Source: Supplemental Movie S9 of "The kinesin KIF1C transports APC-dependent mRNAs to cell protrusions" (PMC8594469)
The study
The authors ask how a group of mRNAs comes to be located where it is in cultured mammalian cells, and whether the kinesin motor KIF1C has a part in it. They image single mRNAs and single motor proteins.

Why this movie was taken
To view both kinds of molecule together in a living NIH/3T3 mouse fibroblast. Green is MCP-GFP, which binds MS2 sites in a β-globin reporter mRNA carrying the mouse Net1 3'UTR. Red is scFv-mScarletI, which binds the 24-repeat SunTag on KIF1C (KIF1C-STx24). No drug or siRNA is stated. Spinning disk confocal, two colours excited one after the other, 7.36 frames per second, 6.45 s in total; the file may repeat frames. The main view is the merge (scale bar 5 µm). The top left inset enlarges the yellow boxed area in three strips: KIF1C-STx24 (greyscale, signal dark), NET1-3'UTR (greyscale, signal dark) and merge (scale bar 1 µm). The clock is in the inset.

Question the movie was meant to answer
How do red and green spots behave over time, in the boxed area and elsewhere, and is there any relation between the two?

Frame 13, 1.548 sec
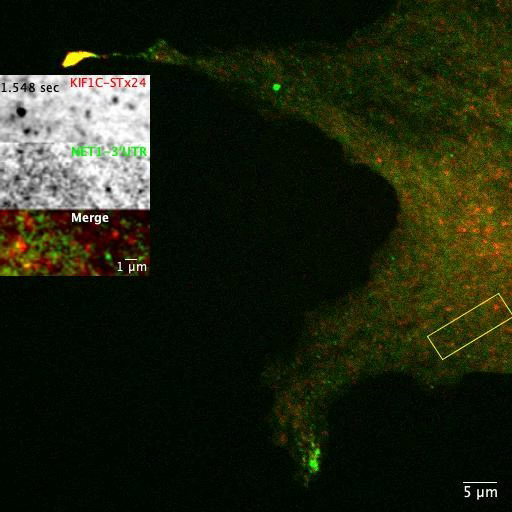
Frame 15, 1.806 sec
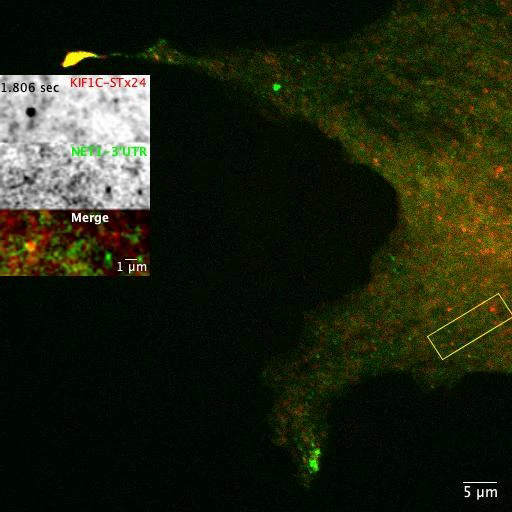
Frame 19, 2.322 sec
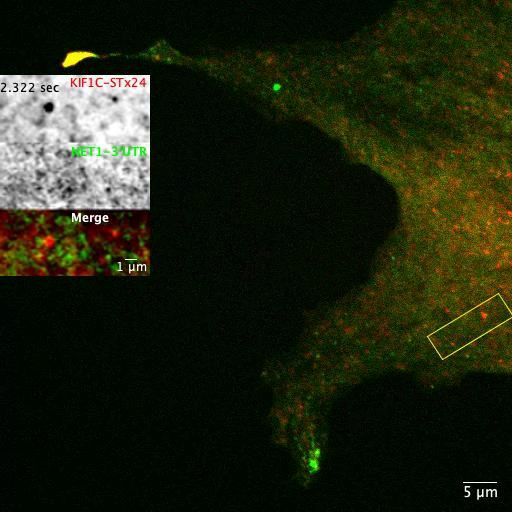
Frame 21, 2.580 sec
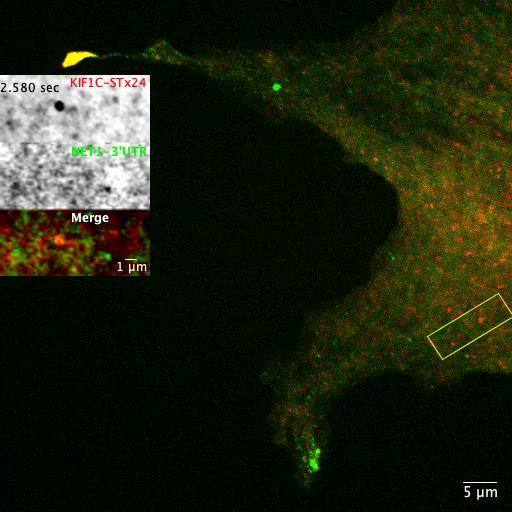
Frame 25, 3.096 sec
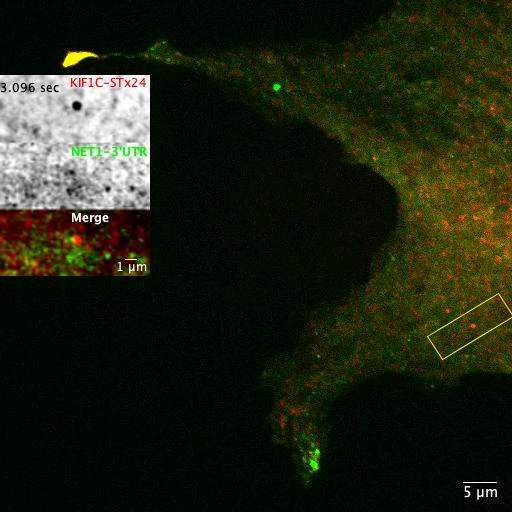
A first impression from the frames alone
One KIF1C particle and a Net1 3'UTR mRNA signal travel outward together for several micrometres. Seen: a compact KIF1C particle crosses the box, mostly at 2-3 µm/s, and reporter mRNA signal lies on it or up to about 0.6 µm behind it at nearly every clock step from 1.032 to 5.676 sec. The signal is clearest at 2.064, 2.838, 3.096, 3.612 and 4.644 sec. Known: chance overlap with slow or diffusing mRNA should not persist through directed motion, and sequential colour imaging displaces a fast partner. Inference: the motor carries a transcript for at least part of the run. Leak between channels would give the same lag, so lag alone is not proof. The varying mRNA strength beside a steady KIF1C signal argues for some real mRNA.

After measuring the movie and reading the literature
One motor particle carries a messenger RNA outward
In one living mouse fibroblast, a bright KIF1C motor particle runs about 12 micrometres outward with a faint messenger RNA signal just behind it, a gap that imaging one colour about an eighth of a second before the other would give; the source paper itself shows this event.

Fibroblasts send some mRNAs, such as Net1, to their protrusions, and this movie asks whether the kinesin KIF1C carries them. The decisive controls (motor without MCP-GFP, control 3'UTR, swapped exposure order) are not available, so what follows rests on internal comparisons and on one particle in each of two movies.

Movie S9 holds 26 distinct images 0.258 s apart. The boxed particle covers 11.5 µm net at a mean 2.48 µm/s. Aligned on the moving motor, the separate NET1 strip shows a compact spot 0.33 µm behind at 3.16 SD; a thousand frame-permuted averages never exceed 1.18. At 15 of 17 steps the signal beats all other times at that place; at 4.128 and 5.160 s it does not. Chance overlap is excluded.

The implied delay is 0.10-0.13 s, half the two-colour cycle, so the gap is most simply sequential imaging. This is inference: exposure order is not stated in the passages read, and lag does not scale significantly with speed.

Red leak would trail in the same way. The main merge cannot test it, because compression paints green onto nearly all eight fast red movers, and a constant green-to-red ratio there is not rejected. One parked spot is also ambiguous. In the separate strips, however, 112 other KIF1C detections carry 0.46 SD of green (0.27-0.67) where proportional leak predicts 1.09, and their same-frame excess is 0.05 (-0.13 to 0.26). Leak may contribute but is unlikely to be the whole signal. The first reader's argument from varying mRNA strength fails: the variation equals background noise.

Movie S10 repeats the event. Green along the red path is 3.15 SD against a permuted maximum of 1.07, and green strength does not follow a four-fold change in red (rho 0.05). A second mRNA there runs with no detectable motor (green 3.45, red at most 0.27), so mRNA movement in that cell is seen independently of red.

None of this is new. Fig. 6C-E marks this very particle, the movie legend names it a co-directed event, and 40 such tracks are plotted. Later work cites that result. Seen here: joint movement. Untested: which motor pulls, how many motors the particle holds (it is the brightest of eight tracked movers), and whether one transcript is carried. The green-only run, visible in Fig. S6E, is most simply untagged KIF1C.

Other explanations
1. mScarletI leak into the GFP channel (about 10%). For: gives the same lag; in the main merge the green asymmetry is 0.08-0.115 of red in the four longest tracks, and a constant ratio over all eight is not rejected (my arithmetic chi2 about 11.7, 7 df). The parked red spot does not settle it: 0.87±0.21 versus about 1.15-1.5 expected. Against: 112 other inset KIF1C detections, with 0.37 of the particle's red, carry 0.46 SD green (95% 0.27-0.67); proportional leak predicts 1.09. Same-frame excess over the same place 2-4 frames away is 0.05 (-0.13 to 0.26). Detections repeat across frames, so the intervals are somewhat narrow; a partial leak contribution is not excluded. S10 argues against leak as the general cause.
2. Codec colour mixing: REAL in the main merge. Nearly all of 8 fast red movers show green at or near zero lag, about 0.2 of red. It cannot make the lagged signal in the greyscale strip.
3. Chance overlap (<1%): permutation.
4. Camera offset or drift (about 2%): not measured independently; could alter the lag but not create a moving signal.

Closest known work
Nearest: PMC8594469 (source, opened in passages): same movie, event and reading. Left as additional: only the permutation null, the 0.10-0.13 s delay and the leak/codec checks, which are method checks, not new biology.
PMC12002053 (opened in passages): KIF1C-CNBP adaptor, same pathway; the passage opened covers track thresholds taken from the source paper.
PMC11294625 (opened in passages): KIF1C condensates take up RNA; cites the source paper's two-colour result.
PMC10256740 (opened in passages): MBNL1 protein co-runs with KIF1C in neurons, about 50-60% of motors; cargo imaged is protein, not mRNA.
PMC10111864 (search abstract only): KIF1C traffics mRNAs, including its own.

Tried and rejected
Main merge as a cotransport census: rejected, because red leaks into displayed green at or near zero lag.
A check spot bins: rejected for bright classes; the white scale bar was not masked.
A check leak test: subtracted the temporal median, which hides leak on parked spots; redone without it.
Parked spot alone as leak control: ambiguous.
mRNA brightness variation as proof of real mRNA: equals noise.
Lag scaling with speed: not significant.
A check S10 tracker: lag and speed there include the parked end; replaced by checks.
Noted only: the particle slows near where another red spot had been parked (kymograph); single case.

